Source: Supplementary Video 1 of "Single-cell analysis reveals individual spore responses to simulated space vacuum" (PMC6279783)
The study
The authors expose dormant Bacillus spores to a high vacuum like that of outer space, then follow individual spores by live-cell microscopy and Raman spectroscopy to see how the vacuum affects them.

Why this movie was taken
It is the untreated control, against which vacuum-treated spores are compared. Wild-type B. subtilis spores (strain PS533), not exposed to high vacuum, were dried on a coverslip, covered with a pad of LB (rich medium) agar and kept at 37 °C. There is one panel and no fluorescent marker: grey levels are transmitted light only. The caption calls the images bright-field; the main text cites this movie alongside DIC images. The caption gives one frame every 15 s or 60 s for 5 h; the 302 frames fit about one per 60 s. An autofocus system held the focus. No clock or scale bar is visible in the first and last frames.

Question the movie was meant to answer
How do the brightness, size and shape of individual untreated spores change over time on rich medium, when, and how much do spores differ from one another?

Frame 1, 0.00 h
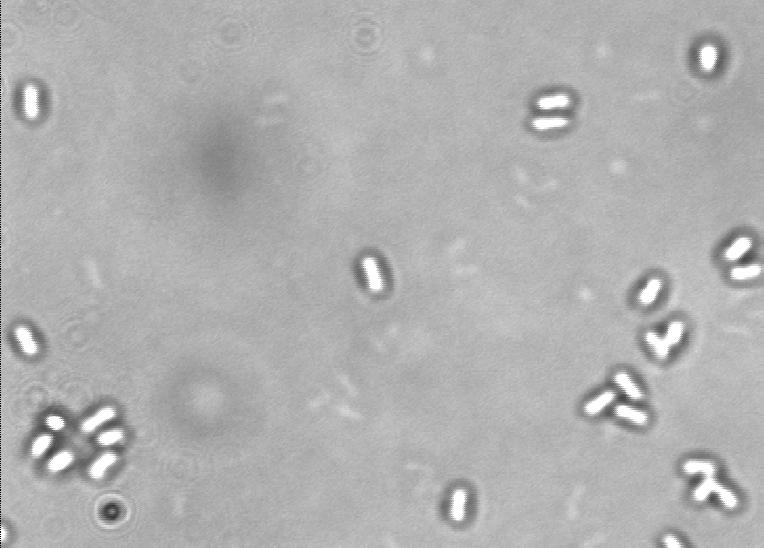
These are dormant *Bacillus subtilis* spores, each a dehydrated core wrapped in an inner membrane, a peptidoglycan cortex and a protein coat. In such spores, calcium dipicolinate (CaDPA), at roughly a tenth of dry weight, replaces much of the core water and holds enzymes inactive, while small acid-soluble proteins shield the DNA. The spore still senses food: in other work, amino acids such as the L-alanine in LB bind germinant receptors in the inner membrane, ions and then CaDPA leave through membrane channels, and lytic enzymes degrade the cortex so the core can swell with water. Metabolism then restarts and the cell outgrows its coat. The experiment asks when each unstressed spore takes these steps, and how widely spores of one genotype differ in timing.

At this moment all of the roughly two dozen spores in focus, single or in small groups, appear dormant. Each is a short, intensely refractile rod or oval, as expected of a dry, CaDPA-packed core that bends light far more than the wet agar. None has dimmed or elongated. Some rounder outlines probably are tilted spores, and the saturated signal would hide modest differences in core refractility. Receptors may already be binding nutrients, but nothing visible shows commitment yet.

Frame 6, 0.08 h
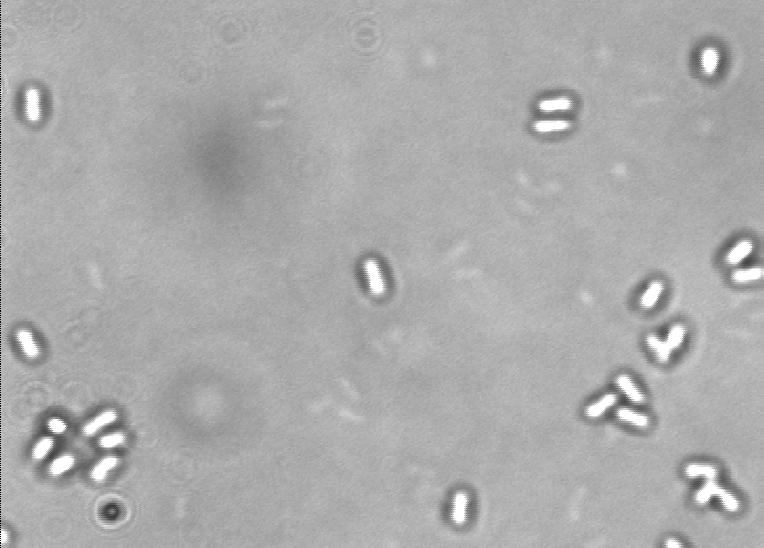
After about five minutes on LB, every spore is still in the lag before rapid CaDPA release. All of them, isolated or clustered, keep the same intense refractility, length and outline, so no core has visibly taken up water and no cortex has opened enough for swelling. In other work on *B. subtilis*, an individual spore drops most of its CaDPA within a few minutes once release begins, with a conspicuous loss of refractility, so a spore that had completed that step should stand out here.

The quiet does not mean the spores are unresponsive. Nutrients probably have to cross the coat and cortex to reach the germinant receptors, and early ion release or slow CaDPA leakage could already be under way, hidden by the saturated signal. Their common small displacement is stage or pad drift, not spore movement.

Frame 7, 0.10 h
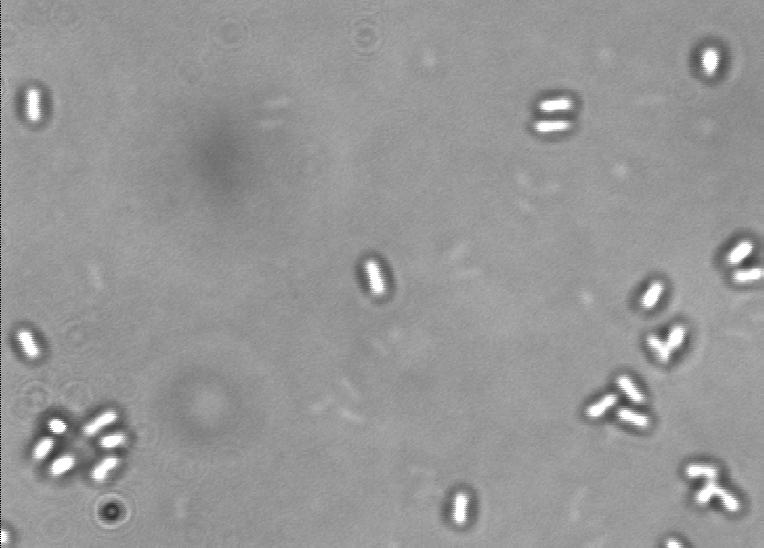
Every spore is still in the lag before rapid CaDPA release, now about six minutes into the movie. Each core stays strongly refractile with the same length and outline, including those touching neighbours in the close groups, so none shows the loss of CaDPA or the water uptake that would mark germination. The slightly darker agar around all of them is a field-wide illumination change, not a spore response.

One minute is short compared with the lag that nutrient-triggered spores often show in other work, where its length varies widely between individuals and partly reflects how many germinant receptors each carries. Receptor signalling or slow CaDPA leakage may be progressing differently from spore to spore here, but the saturated cores would hide it. So far, contact with a neighbour has given no spore a visible head start.

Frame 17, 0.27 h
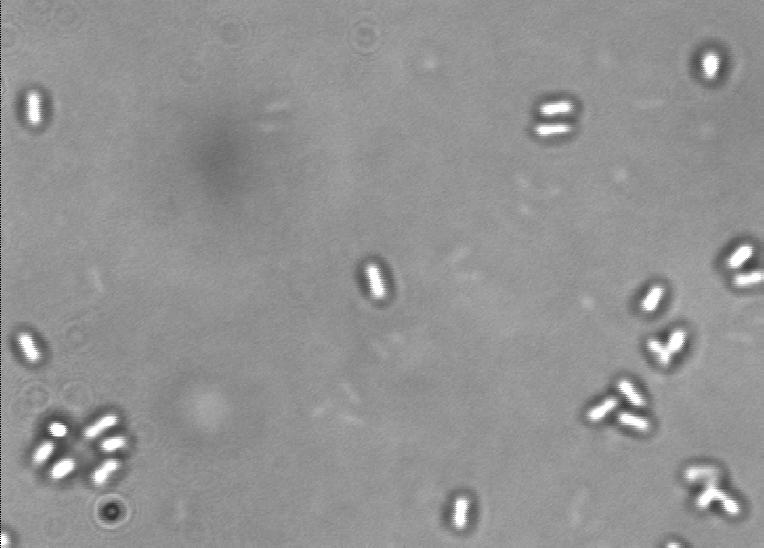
The first spore has begun to germinate: one member of the touching group nearest the lower right corner is losing refractility about 16 minutes into the movie. It was still fully bright at 0.23 h and is grey and blurred at 0.27 h, while the spores it touches stay saturated, so a focus shift cannot explain it. A loss this abrupt, after a long flat lag, fits rapid CaDPA release, with water replacing the lost solute and lowering the core's refractive index. Because part of the core still shines, the spore is probably caught midway, with cortex hydrolysis and full core swelling still to come; its outline has not clearly lengthened.

All the other spores remain in the lag. Since its immediate neighbours share the same medium, the difference probably lies within the spores, for instance in germinant receptor number, rather than in nutrient supply. CaDPA from one spore can trigger others in other work, but no neighbour has followed yet.

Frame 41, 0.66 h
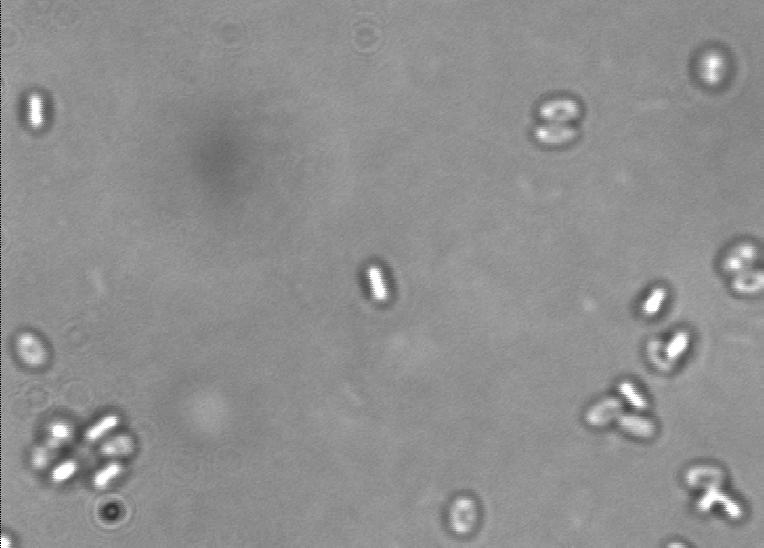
Germination has now spread through the population, and just over half of the in-focus spores have lost their refractility, consistent with CaDPA release and water entering the core. The switch is brief compared with the wait: the lower isolated spore near the left edge was fully bright at 0.40 h, lost most of its refractility by 0.47 h, then faded more slowly until about 0.6 h. In other work a fast fall marks CaDPA release and a slower one cortex hydrolysis and core swelling (PMC4670213), so this spore probably went through both. Dimmed spores also become about half as wide again with hardly any gain in length, as expected if the core expands inside its coat, though loss of the saturated glare could exaggerate this. None has elongated, so outgrowth is not yet visible.

Timing varies sharply even among neighbours. In the group of three, one spore dimmed around 0.47 h and a second by 0.66 h, while the third remains dormant-looking. The stacked pair dimmed within a minute or two of each other, between 0.50 and 0.55 h. That might reflect CaDPA triggering, but the distant right-edge pair began to dim in the same few minutes, so chance would suffice. The first germinator's touching neighbours are still bright some 24 minutes later, so contact alone is not sufficient; differences in receptor number probably matter more.

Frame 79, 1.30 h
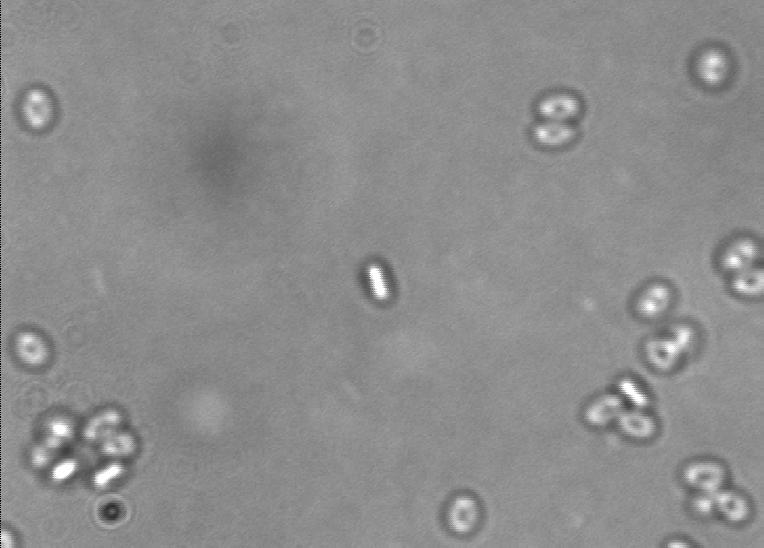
Germination is nearing completion: among spores lying flat enough to score, only four remain fully refractile, namely the central isolated spore, one in the group of three and two in the left cluster. A fifth left-cluster spore, apparently standing on end, is also bright, but its state is unclear because the lower cell of the lower-right group keeps a bright centre even after dimming. The late germinators still switch quickly. The upper-left spore was partly dimmed at 0.76 h and by 0.81 h was a grey oval about half as wide again, as expected of CaDPA loss followed by core hydration. The first germinator's two neighbours finally dimmed one after the other, by 0.88 h and about 1.0 h, while a left-cluster spore held out until after 1.20 h. Such staggering favours differences within spores over a shared trigger.

The recently dimmed spore in the group of three went from evenly grey to an oval with a darker centre by 0.71 h, while the dormant spore beside it did not change, so refocusing cannot explain it; cortex hydrolysis probably let its core expand further. Even the first germinator, an hour on, has not elongated. Dimmed cells swell only slightly now, so they are probably ripening: restarting metabolism and protein synthesis before outgrowth, which refractility cannot report.

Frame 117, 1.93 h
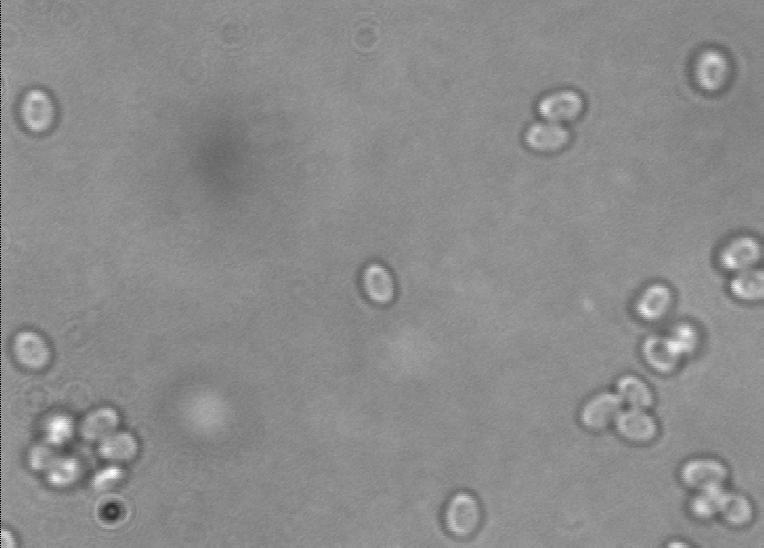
The scorable population has completed the switch out of dormancy: the last four flat-lying refractile spores have all dimmed, consistent with CaDPA release and core hydration. The holdout in the group of three went first, by 1.40 h, then one left-cluster spore by 1.51 h, and the other left-cluster spore and the isolated central one by 1.61 h. A focus step near then altered every cell, but the central spore stayed dim and widened by about half within minutes into an oval, as expected if its cortex was opening. The last left-cluster spore keeps a bright streak, perhaps from incomplete hydration or tilt, and the apparently end-on spore in that cluster stays bright, so when it germinated cannot be read. Among the others, waits ranged from about 0.25 to 1.6 h.

Early germinators may be starting outgrowth: the left cell of the group of three looks longer, and the lower cell of the stacked pair slides gradually along its partner, probably pushed by expansion. The isolated germinated cells also enlarge slowly without changing shape, which fits a core still swelling or beginning to grow inside an intact coat.

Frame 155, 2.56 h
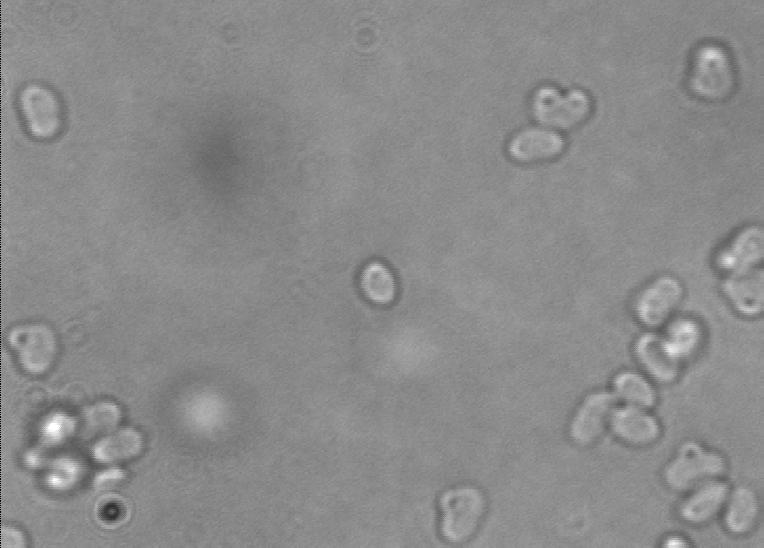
The cells have moved from ripening into outgrowth: they are enlarging and several are changing shape abruptly, probably as the coat gives way. The left cell of the group of three lengthens gradually, supporting the early outgrowth suspected before, and the upper-left cell and the lower cell of the stacked pair also become longer while staying smooth. Elsewhere, slow enlargement gives way to a sudden change. The top cell of the lower-right group becomes lobed between 2.34 and 2.41 h, the isolated bottom cell between 2.44 and 2.51 h, and the lower isolated cell near the left edge by about 2.54 h. The upper stacked cell first narrows at its waist, then puts out two ringed lobes on one flank by 2.54 h while its body stays in one piece, as expected if the coat splits and its edges curl back. The dark spots in the lobes are probably the hollow of these curled edges.

The central cell, among the last to germinate, enlarges slightly but remains a compact oval, so its late start probably delays its outgrowth too. No division is evident.

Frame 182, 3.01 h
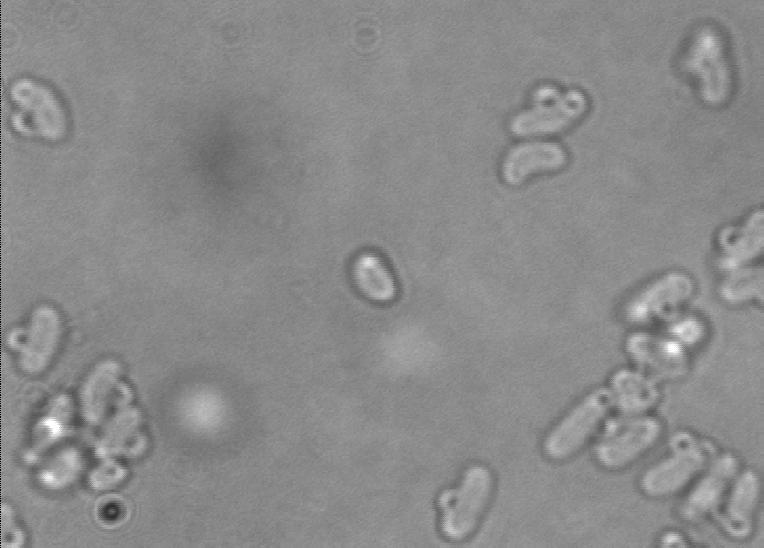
Most cells are now emerging from their coats as rods, making outgrowth the dominant process. The isolated bottom cell, the lower isolated cell near the left edge and the top cell of the lower-right group have straightened and lengthened, each keeping small ringed lobes on one flank. The lobes barely grow while the rod does, which supports reading them as curled edges of the split coat. The upper stacked cell's paired lobes persist in the same way as a rod extends beside them.

The left cell of the group of three lengthens steadily by roughly 40%, presumably through new side-wall synthesis. The upper-left cell bends at about 2.8 h as lobes appear on its concave side; its stacked counterpart is now a smooth crescent, perhaps because unopened coat restrains one flank.

The central cell has lengthened by about a quarter since 2.56 h but is still a closed, smooth oval. It is therefore growing inside its coat, and its late germination has so far delayed coat opening rather than growth itself. No division is evident.

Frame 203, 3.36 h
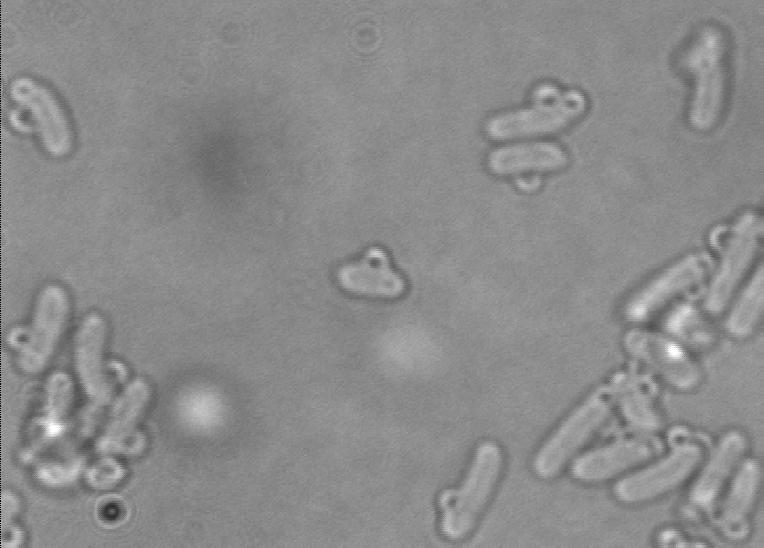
The last compact oval has now entered outgrowth. The central cell kept its shape until 3.12 h, then by 3.19 h became a wedge turned nearly sideways with a ringed lobe on one flank, probably as its coat split. That is about 1.5 h after it dimmed and well after the isolated bottom cell opened, so its late germination probably carried through to outgrowth.

The lower stacked cell snapped from crescent to straight rod between 3.06 and 3.12 h, exposing a lobe on its formerly concave side. This supports the idea that coat restrained that flank, with stored bending released when it gave way. The right-edge pair straightens similarly abruptly by 3.19 h.

Freed cells elongate more gradually at nearly constant width, consistent with side-wall synthesis. In the upper stacked and isolated bottom cells, the end farther from the lobes advances while the lobes stay put, as expected if spent coat clings to the cell without growing. No division is evident.

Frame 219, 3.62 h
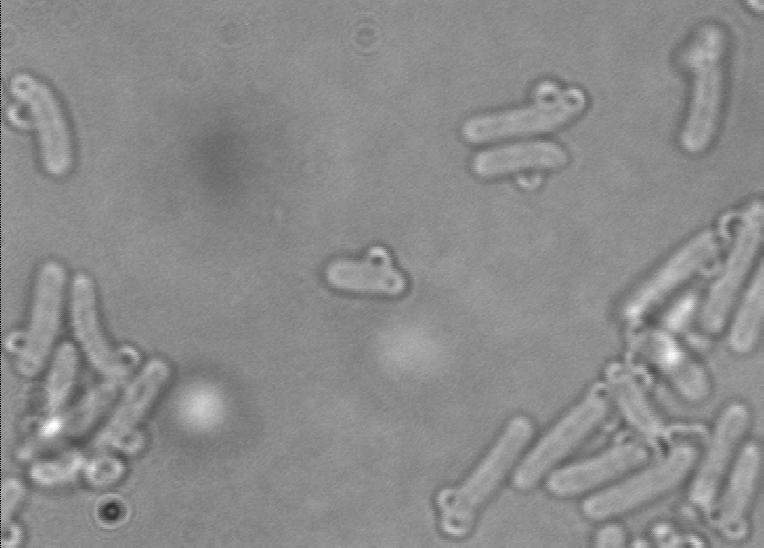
The cells are now mainly elongating as vegetative rods. Over about 16 minutes the isolated bottom cell, the upper stacked cell and the upper-right cell each lengthen by roughly a quarter at nearly constant width, without a pause or a visible division. Even the late central cell gains about a fifth, so its delay has not stopped it growing once opened.

In the upper stacked and upper-right cells the coat-bearing end stays put while the other advances. That probably reflects anchoring by the coat rather than growth at one pole: in other work, *B. subtilis* inserts new wall along its cylinder, guided by MreB, so a rod held at one end would advance at the other. The isolated bottom cell is held less firmly: between about 3.50 and 3.64 h it swings toward the lower-right cluster while its inner end draws out of one half of its coat, leaving an empty ring behind.

In the lower-right cluster, a ringed lobe on one rod opens into a long, thin, empty-looking shell as the rod slides away from beneath it. This strengthens the view that the lobes are split coat. Neighbouring rods there also shift outward as they lengthen, probably pushing one another.

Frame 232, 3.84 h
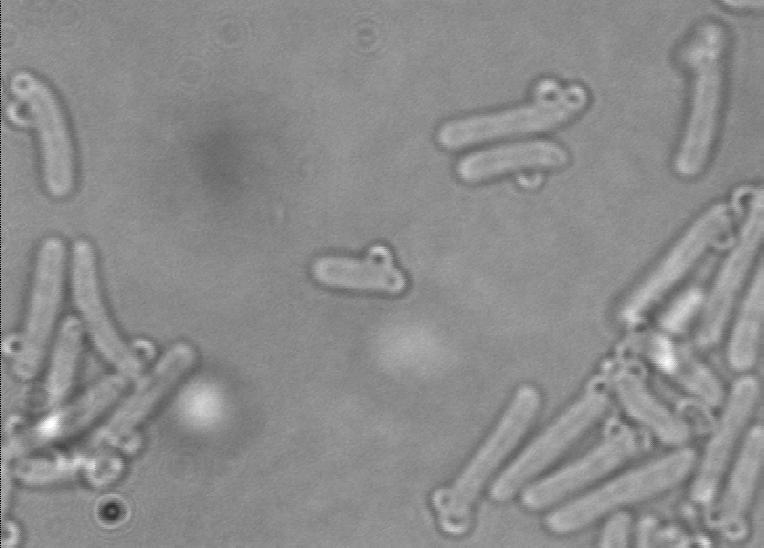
The cells continue to elongate as vegetative rods. In about 13 minutes the isolated bottom cell, the upper stacked cell and the upper-right cell each lengthen by roughly a fifth at nearly constant width; if growth is exponential, that implies a length doubling in about 50 minutes. The central cell gains a similar fraction, so its delay now looks like a late start rather than slower growth. Coat-bearing ends still stay put while free ends advance.

In the lower-right cluster, the thin, shell-like coat keeps its flattened shape until 3.69 h, then becomes a compact ring by 3.72 h, while the short rod beside it takes on a clearer outline and a neighbouring rod shows lobes at its inner end. A change this sudden amid steady growth is probably mechanical: expanding rods free a strained coat, which recoils and curls. Rods there and in the left cluster keep extending outward, probably crowding one another. No septum or separation is evident.

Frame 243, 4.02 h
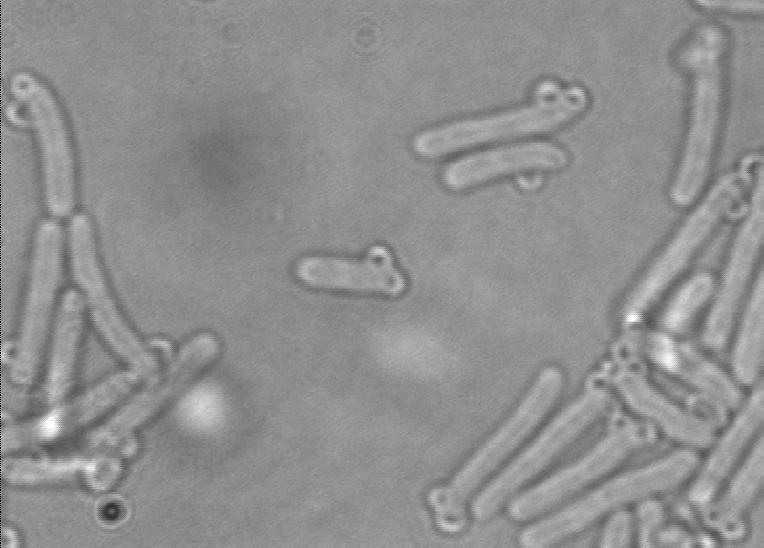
The cells are still elongating as vegetative rods, and growth is now bringing separately germinated cells together. In about 11 minutes the upper stacked, isolated bottom, upper-right and late central cells each lengthen by roughly 17–20%, consistent with the earlier estimate of a doubling in about 50 minutes. The central cell still shows no growth-rate deficit, so its lag has left it shorter but not slower.

The free end of the upper-left cell and the free ends of the two upright left-cluster rods close the gap between them and meet by about 3.99 h. The resulting chain-like arrangement is therefore contact between unrelated cells, not division, and none bends abruptly yet.

In the lower-right cluster, the short rod gains a distinct rounded end around 3.95 h and extends between its neighbours. It was probably tilted and is settling into the focal plane as it grows, so its apparent lengthening may overstate wall synthesis. No convincing septum is visible.

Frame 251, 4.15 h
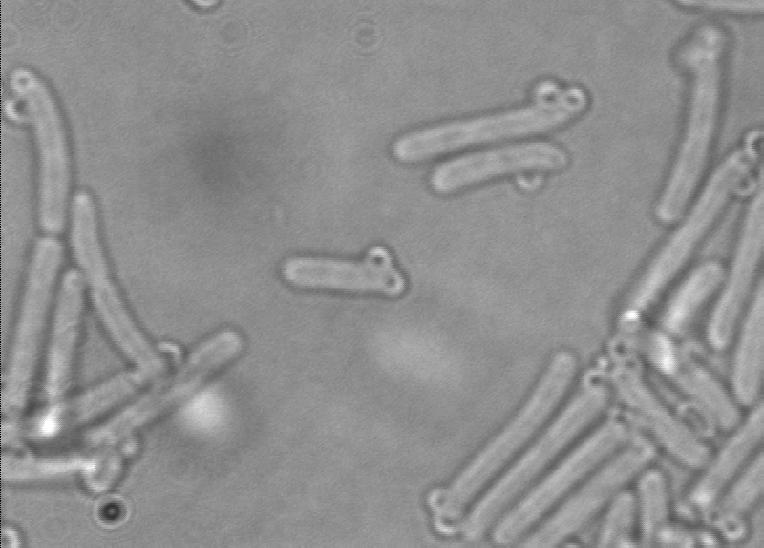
Elongating rods are now pushing on one another, so growth is beginning to set the arrangement of the microcolony. Where the upper-left cell met the two upright left-cluster rods, one upright rod stays end to end with it and is driven back toward the cluster, while the other slips past and extends alongside. Unlinked, movable ends support the earlier reading of contact rather than division.

In the lower-right cluster, the lowest rod of the fan pivots abruptly between 4.04 and 4.07 h, its inner end swinging toward its neighbours and closing the wedge between them. The rods then lie nearly parallel. Shorter rods lengthening beneath probably pushed it until friction or a coat attachment gave way; elongation alone is too gradual to explain the jump.

Less crowded cells, including the late central one, lengthen by about 11–13% in eight minutes at constant width, still close to a 50-minute doubling. No convincing septum is visible.

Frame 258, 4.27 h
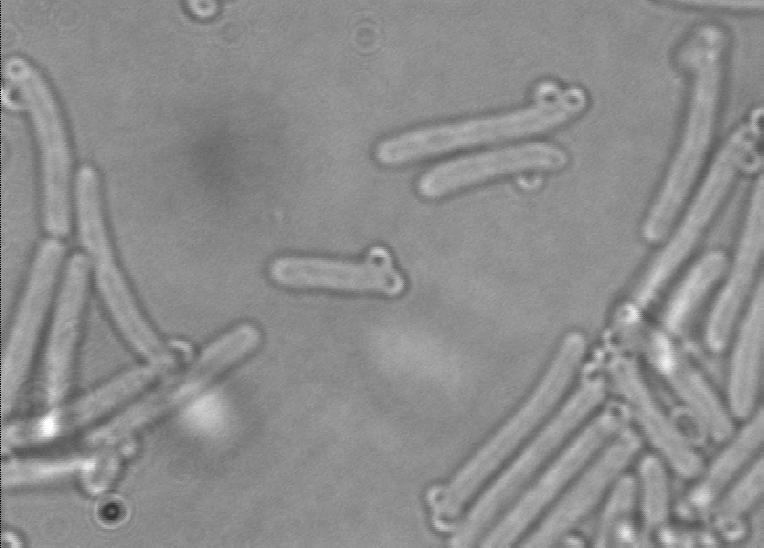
The rods keep elongating, and growth in confinement is now changing which of their ends move. Among uncrowded cells, the upper stacked, lower stacked and late central rods each lengthen by about 9–10% in seven minutes at constant width, still consistent with a doubling near 50 minutes. Their coat-bearing ends stay fixed.

The upper-left cell differs: with its free end butted against an upright rod, its coat-bearing end is gradually driven outward. Its coat is therefore only a weak anchor, probably adhesion or friction that gives way once the opposite end is blocked; this supports wall growth along the cylinder. The upright rod it meets tilts, the next one rises almost level with it, and the curved rod slides further past.

In the lower-right cluster, fan rods extend outward past coats that stay near the junction, while the outermost rod extends its inner end instead. The upper-right cell's free end closes on a cluster rod and begins to lie alongside it. No convincing septum is visible.

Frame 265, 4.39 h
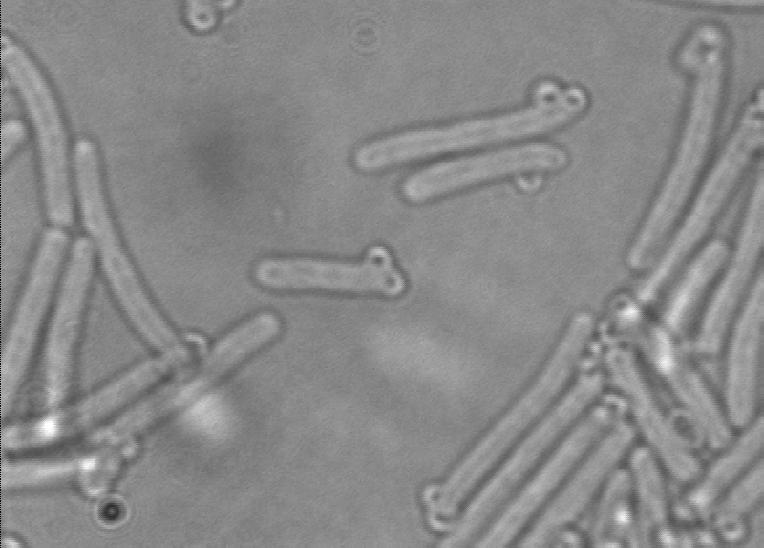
The rods continue to elongate steadily, so differences in their length still mostly record when they escaped dormancy. The two stacked cells and the late central cell each lengthen by about 10–13% in seven minutes at constant width, still near a 50-minute doubling. The upper stacked cell is now about 1.6 times the central cell's length, equivalent to roughly 35 minutes of growth and close to the gap between their coat openings.

The curved rod on the left advances at both ends, one further past the upper-left cell and one toward a coat ring, which fits wall insertion along the cylinder when neither end is anchored. The upright rods keep driving the upper-left cell's coat-bearing end outward. In the lower-right cluster, the outermost rod's inner end bends away as it extends past the coat debris, and the upper-right cell slides further alongside its neighbour.

No constriction is visible, but *B. subtilis* can form septa without one, so internal division cannot be excluded.

